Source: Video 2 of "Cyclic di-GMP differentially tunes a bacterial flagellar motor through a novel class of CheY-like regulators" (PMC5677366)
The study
The authors work with Caulobacter crescentus, an aquatic bacterium whose motile swarmer cells carry a single polar flagellum. They delete genes for CheY-like proteins and test what these proteins do in swimming, chemotaxis and surface attachment.

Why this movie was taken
It is part of the tests of motor behaviour in a mutant lacking cleA, a gene for a CheY-like protein that lies in a chemotaxis gene cluster. The strain is NA1000 ΔpilA ΔcleA; pilA is also deleted so that the cells lack adherent pili. Video 1 shows the ΔpilA control. A cell grown in PYE medium is tethered to a glass cover slip. Single panel, phase images, no fluorescent marker; the cell body is the dark shape. Recorded with a 100x oil objective at 50 frames per second; the playback rate of this file is not stated. No scale bar or clock is given, and the paper does not say which part of the cell is attached.

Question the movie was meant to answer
How does the tethered cell move over time, does its direction of rotation change, and if so how often, compared with the control strain?

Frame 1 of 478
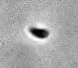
The system is a single Caulobacter cell attached to glass, whose body can report what its flagellar motor is doing. In a swarmer cell, the motor at one pole is driven by ions flowing through stator complexes, which push on a rotor and turn the hook and helical filament. If the filament or the region around it is held by the glass, that torque turns the cell body instead. In Caulobacter, clockwise motor rotation is the default and pushes the cell forward; binding of the main chemotaxis CheY, CheYII, reverses it to counterclockwise and pulls the cell backward (PMC7534056). This cell lacks CleA, a different CheY-like protein, so the test is whether its motor still reverses, and how often. Loss of PilA removes the pili that could otherwise hold the body to the surface.

Here the cell is a short, curved rod, convex along one side and flatter along the other, as expected for Caulobacter. One end tapers, while the blunter end is paler, perhaps because the body is slightly tilted relative to the glass. The filament is too thin to resolve in phase, so the anchored point cannot be identified. A single frame gives only an orientation; whether the motor is turning, and in which direction, remains open.

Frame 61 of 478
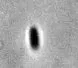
The flagellar motor turns the tethered body through whole circles and already reverses, so the ΔcleA motor can switch. In the first 1.2 s the free end makes one turn counterclockwise in the image, then about 2.7 turns clockwise, about 1.5 turns counterclockwise, and two turns clockwise again. The three reversals fall near frames 10, 25 and 47. No other cell is in view, so contact cannot drive them, and arcs of more than a full turn in each sense are too large for thermal jiggling or recoil of a twisted tether.

The body's midpoint stays on a small ring, as if the cell pivots about a fifth of its length from one end, and the convex flank keeps the same side relative to the free end. The body is therefore turning in the plane of the glass rather than rolling over.

The two directions differ. Clockwise runs average about 7-9 turns per second if every frame was kept, whereas the counterclockwise run near frames 25-47 averages about 3 and almost stops twice, near frames 33-35 and 39-41. Uneven drag, fewer working stators or a direction-dependent torque could each explain this. The clockwise run is slowing by frame 61.

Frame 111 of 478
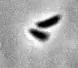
The ΔcleA motor reverses twice more, once on each side of a long counterclockwise run. The clockwise run fades out near frame 63. The body then turns counterclockwise in the image by about 3.2 turns over 0.8 s, with an uneven motor: fast at first, almost stalled near frames 77-80, slow for the next 200 ms, then faster again. Near frame 104 it nearly stops and reverses, and by frame 111 it has gone almost nine-tenths of a turn clockwise.

A first swimmer crosses close to the anchored end at frames 97-101 without dislodging the cell or changing its direction. It covers about one body length per frame, so it is fast, or frames are missing from the file. By frame 111 a second cell has come alongside. It enters out of focus at frame 106, after the reversal has begun, and comes into focus by frame 109, so it is a motile neighbour rather than a daughter. The lower cell is the tethered one: its midpoint still lies on the old ring, and its convex flank keeps the same side relative to the free end.

Neither reversal coincides with contact, which favours switching by the motor itself. Contact or flow could disturb the body from here on.

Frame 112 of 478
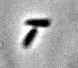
The tethered cell makes a large swing while the neighbour keeps moving, which supports the reading that one is anchored and the other swims. The lower body turns by about 100° clockwise in the image, continuing the clockwise run that began near frame 104. Its two long axes cross near its upper end, which fits a pivot there, and its convex flank keeps the same side relative to the free end. If every recorded frame was kept, this took 20 ms, or roughly 14 turns per second, plausible for flagellar torque and among the fastest swings so far.

The newcomer advances by nearly half its length, about 40 µm/s for a body of roughly 2 µm, close to the 45 ± 19 µm/s measured for Caulobacter swarmer cells (PMC7568532). Its curved outline now looks straight, probably because the body rolls against its rotating flagellum. The tethered cell's pivot end nearly meets the swimmer's flank, so contact or flow could have contributed to the speed of this swing, though not to its direction, which was set earlier.

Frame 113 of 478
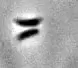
The tethered cell probably keeps turning the same way, but more slowly. Its free end swings about 35-40° further clockwise in the image, against about 100° in the previous step, or roughly 5 turns per second if all frames were kept. The two body axes again cross near the same end, and the convex flank stays on the same side, which strengthens the pivot reading. Two successive short swings in one sense give no sign of a reversal, although nearly full turns the other way are not strictly excluded. Motor direction cannot be assigned without knowing the viewing side.

The swimmer is still moving and slides about a third of its length past the anchored cell, again near 40 µm/s for a 2 µm body. Its outline is curved again, supporting the idea that the body rolls as its flagellum turns. It now lies across the path of the free end, so crowding or flow may have slowed the swing; variable motor speed or uneven tether drag could too.

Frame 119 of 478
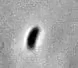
The ΔcleA motor reverses again, this time from clockwise to counterclockwise in the image. The free end first continues clockwise, by about 35° and then 75°. It nearly stops between frames 115 and 116, then sweeps back counterclockwise through about 30°, 90° and 40°. The convex flank identifies the free end throughout, and the opposite end stays near the pivot, so the body retraces its arc. The clockwise run ending here lasted about 0.2 s and 1.6 turns.

The neighbour swims out of view by frame 115, before the return swing, so contact cannot drive it. At this scale, flow from the swimmer should also die almost at once. The swing back far exceeds thermal jiggling, and earlier runs of two to three turns make elastic recoil of a twisted tether an unlikely cause.

CleA is therefore not needed for switching in this cell. Caulobacter cells lacking all twelve CheY homologs fail to reverse (PMC7534056), so another CheY-like protein, probably CheYII, is a better candidate than spontaneous rotor switching; nothing in the movie reports which one acts. The switching is already frequent, with six reversals in about 2.3 s.

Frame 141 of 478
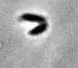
The ΔcleA motor runs counterclockwise, slows, and then switches back to clockwise just before frame 141. After the last reversal the free end goes counterclockwise in the image for about 1.5 turns in 0.46 s, one of them since frame 119, or roughly 3 turns per second. It creeps by 5-25° per frame through much of the second half. Its midpoint stays on the same ring, with the pivot roughly a fifth of a body length in from the anchored end. This fits the freely rotating joint that a tethered motor would provide.

At frame 138 the body almost stops. By frame 139 it is turning the other way, and in 60 ms it swings about 220° clockwise, up to roughly 16 turns per second. The switch therefore again follows a slow counterclockwise phase.

Another cell, somewhat longer, swims in at the same moment: it is absent at frame 138 and its tip already meets the free end at frame 139, staying in contact to frame 141. It comes from the side that could push the free end clockwise, so it may have helped start this swing. The arrival is far too quick for division.

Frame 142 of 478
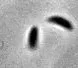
The tethered ΔcleA cell keeps rotating clockwise, with no sign that meeting the neighbour stalled it. Its free end swings from touching the swimmer to pointing away, about 125° clockwise in the image, in the same sense as the previous three steps. The two body axes cross about a quarter-length from the anchored end, and the convex flank keeps its side relative to the free end.

Over 20 ms, that is roughly 17 turns per second, one of the fastest swings so far. The swimmer's passage could have started the swing by pushing the free end clockwise. However, the body turns on through more than the arc any contact could push, and the tip has already lost the swimmer, so motor torque probably carries it.

The neighbour leaves the contact without sticking, travelling slightly more than one body length. In 20 ms this would exceed 100 µm/s, well above the 45 ± 19 µm/s measured for Caulobacter swarmers (PMC7568532) and like the swimmer seen near frame 99. Either these cells are unusually fast or recorded frames are missing, in which case all rotation speeds here would be overestimates.

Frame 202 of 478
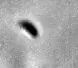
The ΔcleA motor switches direction four times in this 1.2 s, near frames 147, 164, 181 and 198. The clockwise swing begun at the swimmer's contact goes on to about two full turns by frame 147, long after that cell has left, so the motor was driving it. The free end then turns about 1.3 turns counterclockwise in the image, 2.9 clockwise, 2.3 counterclockwise, and about one turn clockwise by frame 202. The midpoint stays on the same small ring, and the convex flank keeps its side relative to the free end.

The counterclockwise run after frame 147 slows until the body stands still for about 60 ms near frames 160-163. A few frames later it swings clockwise at more than 10 turns per second. The stop comes with no swimmer in focus beside the cell, so it probably belongs to the motor or its tether.

Other swimmers pass at frames 143-149, one of them out of focus and overlapping the body near frame 148, and another at frames 186-189. The reversal near frame 147 falls in one of these visits; those at 164, 181 and 198 do not. Contact is thus not required for switching.

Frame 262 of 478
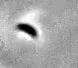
The ΔcleA motor now switches at a nearly regular pace, with reversals near frames 212, 222, 234, 243 and 258, five in 1.2 s. The free end turns in the image by about 1.7 turns clockwise, 1.4 counterclockwise, 2.0 clockwise, 1.1 counterclockwise and 3.0 clockwise, and it has begun turning counterclockwise again by frame 262. The midpoint stays on the old ring and the convex flank keeps its side relative to the free end, so the anchor still acts as a freely turning joint.

No other cell in focus comes near the body throughout, so this is the clearest stretch for assigning the reversals to the motor itself. Each run lasts only about 0.2-0.3 s. A recoiling tether could not wind and unwind through such unequal, multi-turn arcs.

The two directions remain unequal in speed: clockwise runs average about 8-10 turns per second, whereas the full counterclockwise runs average about 6-7. Because clockwise turns are faster, the body has a net clockwise advance here although the runs alternate. Whichever CheY-like protein drives the switch without CleA, both rotor states are short-lived in this cell.

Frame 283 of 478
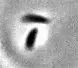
The ΔcleA motor reverses near frames 267 and 277, and swimmers passing close by again fail to dislodge the cell. The free end finishes a short counterclockwise run in the image, turns about 1.75 turns clockwise in 0.2 s, and then goes about 0.7 turn counterclockwise by frame 283. The convex flank and the pivot keep their usual places.

The reversal near frame 267 occurs with no other cell beside the body. A partly out-of-focus swimmer then arrives at frame 273, and its outline overlaps the free end at frames 274-275. The body turns only about 15° in that step, between swings of about 85° and 65°, so crowding probably slowed it briefly. It keeps turning clockwise for two more frames, and the swimmer is gone when the motor reverses near frame 277.

A second visit, perhaps by the same cell, begins at frame 282. By frame 283 that swimmer lies along the side opposite the free end, close to the anchored end. The counterclockwise run was already under way at 10 turns per second or more in its last steps, so the visitor did not start it.

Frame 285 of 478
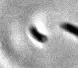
The ΔcleA motor keeps turning the tethered body counterclockwise in the image, with a brief slowing while the swimmer lies alongside. The free end swings about 20° and then about 45°, or roughly 3 and then 6 turns per second if every frame was kept, after steps of about 70° just before frame 283. The body axes again cross near the old pivot, and the convex flank keeps its side.

The swimmer leaves by more than half to nearly one body length per step, about 60-90 µm/s for a 2 µm body, so it is fast or frames are missing. It cannot be pushing the free end, which points away, and the swing quickens as it recedes. The dip in speed could reflect crowding at the short arm beyond the pivot, but this motor also slows in counterclockwise runs with no neighbour present.

This continues the run that began near frame 277, with no reversal in these two frames.

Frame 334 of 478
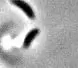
The ΔcleA motor goes on switching, with reversals near frames 293, 303, 320 and 329, four in just under 1 s. The counterclockwise run in the image ends near frame 293. The free end then turns about 1.8 turns clockwise, 1.5 counterclockwise, 1.2 clockwise, and about 0.6 turn counterclockwise by frame 334. The old pivot near the other end holds, and where the curve is clear, the convex flank keeps its side.

The clockwise runs average about 7-9 turns per second and the complete counterclockwise run about 4.5. That counterclockwise run stands still for about 60 ms near frames 309-312 and then resumes in the same direction, so a stop does not always lead to a reversal. Stalled torque, a dragging tether or a brief neutral state of the rotor would look alike here.

No focused cell is near during any of these four reversals; only a large blurred neighbour, above or below focus, lingers beside the tethered cell. The strongly curved cell that has appeared by frame 334, probably a swimmer, lies beyond the anchored end, while the free end points away.

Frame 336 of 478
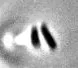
The ΔcleA motor keeps turning the tethered body counterclockwise in the image, in the run that began near frame 329. The free end swings about 15° and then about 25°, or roughly 2 and 4 turns per second if every frame was kept, after steps of about 40-50° before frame 334. The body axes cross nearer the anchored end, and the convex flank keeps its side, so the tether still acts as a pivot.

The swimmer's leading end nearly touches the anchored end, then its body slides alongside. The slowing coincides with this close approach, so crowding could have caused it. The free end still moves toward the swimmer, which favours motor torque over a push, although a nudge on the short arm beyond the pivot would turn the body the same way. The swimmer advances about half and then nearly one body length, so it is fast or frames are missing. Its outline straightens, again suggesting body roll.

No reversal occurs in these two frames.

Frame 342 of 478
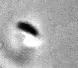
The ΔcleA motor reverses again, from counterclockwise to clockwise in the image. The free end first continues counterclockwise, slowing from about 35° to 15° per step. It then turns back by about 20°, 45°, 20° and 90°, or up to roughly 12 turns per second if every frame was kept. The convex flank keeps its side relative to the free end, and the old pivot holds.

The swimmer's trailing end passes close to the free end at frame 337, so crowding or flow could have helped slow it. However, the swimmer is leaving before the return swing and gone by frame 339, so it cannot drive it. The return carries the body well past its frame 336 position, making simple tether recoil less likely. Many earlier reversals, several with no cell nearby, show that this motor switches without such contact.

The counterclockwise run that ends here lasted about 0.18 s and just under one turn. Switching without CleA therefore works in both senses, probably because another CheY-like protein acts on the rotor.

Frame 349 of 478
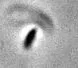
The ΔcleA motor sustains a clockwise run in the image after the reversal near frame 338. The free end turns about 115°, 55° and 100° in successive views, a half-turn across the next 40 ms, then about 80° and 100°. That is nearly 1¾ turns in 140 ms, or about 12 turns per second if every frame was kept. The body returns to the same two orientations after 80 ms, so its average speed is fairly steady, and the pivot holds.

With the earlier return swing, the body has now made more than two turns. Recoil of a twisted tether is therefore a poor explanation, and a true motor switch is better supported.

A blurred shape, probably a swimmer above or below focus, passes round the tethered cell counterclockwise, covering about two body lengths in 100 ms. The body turns the opposite way without lasting slowing, so the passing cell is unlikely to drive it. This is among the fastest stretches seen, in keeping with the higher speed of earlier clockwise runs.

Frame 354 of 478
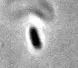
The ΔcleA motor keeps the tethered body turning clockwise in the image, so the state entered near frame 338 has now lasted over 300 ms and about three turns. The free end passes from lower left to left, upper left, upper right, right and finally down, in steps of about 60°, 70°, 80°, 30° and 75°. That is almost nine-tenths of a turn in 100 ms, or about 9 turns per second if every frame was kept, slower than the previous 12. The pivot holds and the convex flank leads throughout.

The slowest step follows the free end's overlap with the blurred neighbour, but that cell is probably at another depth. Crowding is possible; variable torque, or drag that changes as the body tilts against the glass, would also fit. The quick recovery argues against a lasting stall.

In turns this matches the longest clockwise run so far, the one near frames 243-258. Some counterclockwise runs have lasted longer in time, up to 0.8 s, but at about half the speed. Without CleA, this motor holds either direction for only a fraction of a second before switching.

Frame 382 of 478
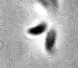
The ΔcleA motor ends its clockwise run right at frame 354 and reverses twice more, near frames 363 and 370. The free end turns about 0.7 turn counterclockwise in the image, with short stops near frames 355-356 and 358-359, then 0.9 turn clockwise, then about 1.5 turns counterclockwise by frame 382. The clockwise run lasts only 0.14 s, the shortest complete run so far. The midpoint stays on the old ring and the convex flank keeps its side, so the tether still behaves as a free joint.

The blurred neighbour lingers above for over half a second, so it is not simply swimming past, and the free end sweeps under its outline at several angles. It could add drag, but the body goes on to turn both ways below it, so it does not hold the cell.

A focused swimmer enters at frame 379, well after the last reversal, and by frame 382 lies close to the free end. The body keeps turning counterclockwise as it arrives, with one step of about 75° just before frame 382, so the visitor has not stalled it.

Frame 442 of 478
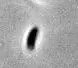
The ΔcleA motor reverses near frames 393 and 410 and then keeps one direction for longer than before. The counterclockwise run in the image goes on past the swimmer beside the free end at frame 382, which crosses under the body and is gone by about frame 386. Near frame 393 the body reverses and makes three clockwise turns in 0.34 s, about 9 turns per second. From frame 410 it turns counterclockwise for about three turns by frame 442, averaging under 5 turns per second, and stands still for about 60 ms near frames 429-431 before resuming the same way. The pivot and convex flank keep their usual places.

A neighbour about 1.7 times as long passes the free end at frames 400-404, while the clockwise run continues at about 90-100° per step beside it. It swims, and its length suggests a predivisional cell, which in Caulobacter can carry a new flagellum opposite the stalk. Another swimmer passes farther off at frames 408-410, around the time of the second reversal, but no contact is visible.

The lingering blurred neighbour also retreats almost out of view, leaving the tethered cell largely undisturbed.

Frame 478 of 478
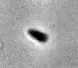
The ΔcleA motor keeps working and switching to the end of the movie. The counterclockwise run in the image that began near frame 410 continues until frame 473, making 4.5 turns in about 1.3 s, the longest run in the recording. It is uneven, almost stopping near frames 445-446 and 457-461. Near frame 473 it reverses, and the last 0.1 s carries the free end about 1.2 turns clockwise, at nearly 12 turns per second. The old pivot holds and the convex flank keeps its side.

A swimmer meets the free end at frames 463-464 and leaves by frame 466. The body had already stalled before it arrived, and soon resumes in the same direction, so the contact neither caused the stop nor switched the motor. Another swimmer passes above at frames 474-476, just after the final reversal.

The body looks shorter when pointing right, so it probably tilts as it turns, which could vary drag.

Over about 9.5 s at 50 frames per second, this motor reversed 29 times, about three times per second. It spent roughly 60% of the time turning counterclockwise at about 4 turns per second and 40% clockwise at about 9. CleA is therefore dispensable for switching in this cell.

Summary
In a Caulobacter cell tethered by a flagellum, the ion-driven motor turns the body because the filament is held. This ΔcleA cell behaves that way: it pivots about a fixed point near one end while the other end sweeps whole circles, although the filament is unseen and the attached part was not identified. Followed through every frame, the body alternates throughout between counterclockwise and clockwise turning in the image, reversing 29 times in 9.5 s. Most runs last 0.15-0.5 s and one to three turns; the longest is 4.5 turns over 1.3 s, from about 8.2 to 9.4 s. Clockwise runs average about 9 turns per second. Counterclockwise runs average about 4 and include brief stops of 40-80 ms. The body spends about 62% of the time turning counterclockwise. Swimmers pass or touch the cell repeatedly without dislodging it, and many reversals occur with none nearby. Times assume 50 frames per second with none lost; some swimmers cover a full body length per frame, so frames may be missing and absolute rates too high. CleA is not needed for rotation or switching. Caulobacter lacking all twelve CheY homologs does not reverse (PMC7534056), so another CheY-like protein, probably CheYII, is likely to act here; the movie does not report it.

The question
Largely answered for this cell. The tethered ΔcleA cell rotates and changes direction about three times per second. Multi-turn runs in both senses make tether recoil an unlikely cause. Eleven of 29 reversals fell within 0.1 s of a swimmer in focus, but such periods fill 37% of the movie, so swimmers do not explain them.

The ΔpilA control cell in Video 1, examined at every second frame, turns mainly counterclockwise in steady runs of up to about 4 s, broken by about six short clockwise episodes. That is about 12 reversals in 15.4 s, or 0.8 per second if it too was recorded at 50 frames per second, with about 88% of the time counterclockwise. The ΔcleA cell thus switches nearly four times as often and spends about three times as large a share of time clockwise. Very brief control reversals could be missed at that sampling, but its seconds-long one-way runs have no match here. This is one cell per strain, so it does not establish that loss of CleA causes the difference. The viewing side is unknown, so true motor direction is unassigned.

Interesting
1. Clockwise turning in the image is about twice as fast as counterclockwise, and the control shows the same tendency (about 8 against 5 turns per second). A direction-dependent motor torque could explain this, as could a filament or body held differently against the glass in each sense. High confidence in the difference, low in its cause. If it is torque, the faster sense may be the one that pulls the cell backward. Test with beads on filament stubs away from the surface.

2. Counterclockwise runs tend to start fast and slow down, averaging about 20° per frame just before they end against about 50° at the end of clockwise runs, and the clearest stops all fall in counterclockwise runs. The control's counterclockwise runs stay steadier. CheY-like proteins that alter motor speed, stator loss, or drag from the tether might contribute. Moderate confidence in the pattern, low in its cause. Test by recording a bead on the hook at over 1,000 frames per second in both strains.

3. The pivot appears about a fifth of a body length in from the pole, although Caulobacter's flagellum is polar. A bent hook tucked beneath a tilted body could explain this, as could a different attachment. Moderate confidence in the offset, low in its cause. Test by labelling filament, hook and holdfast and measuring tilt in three dimensions.

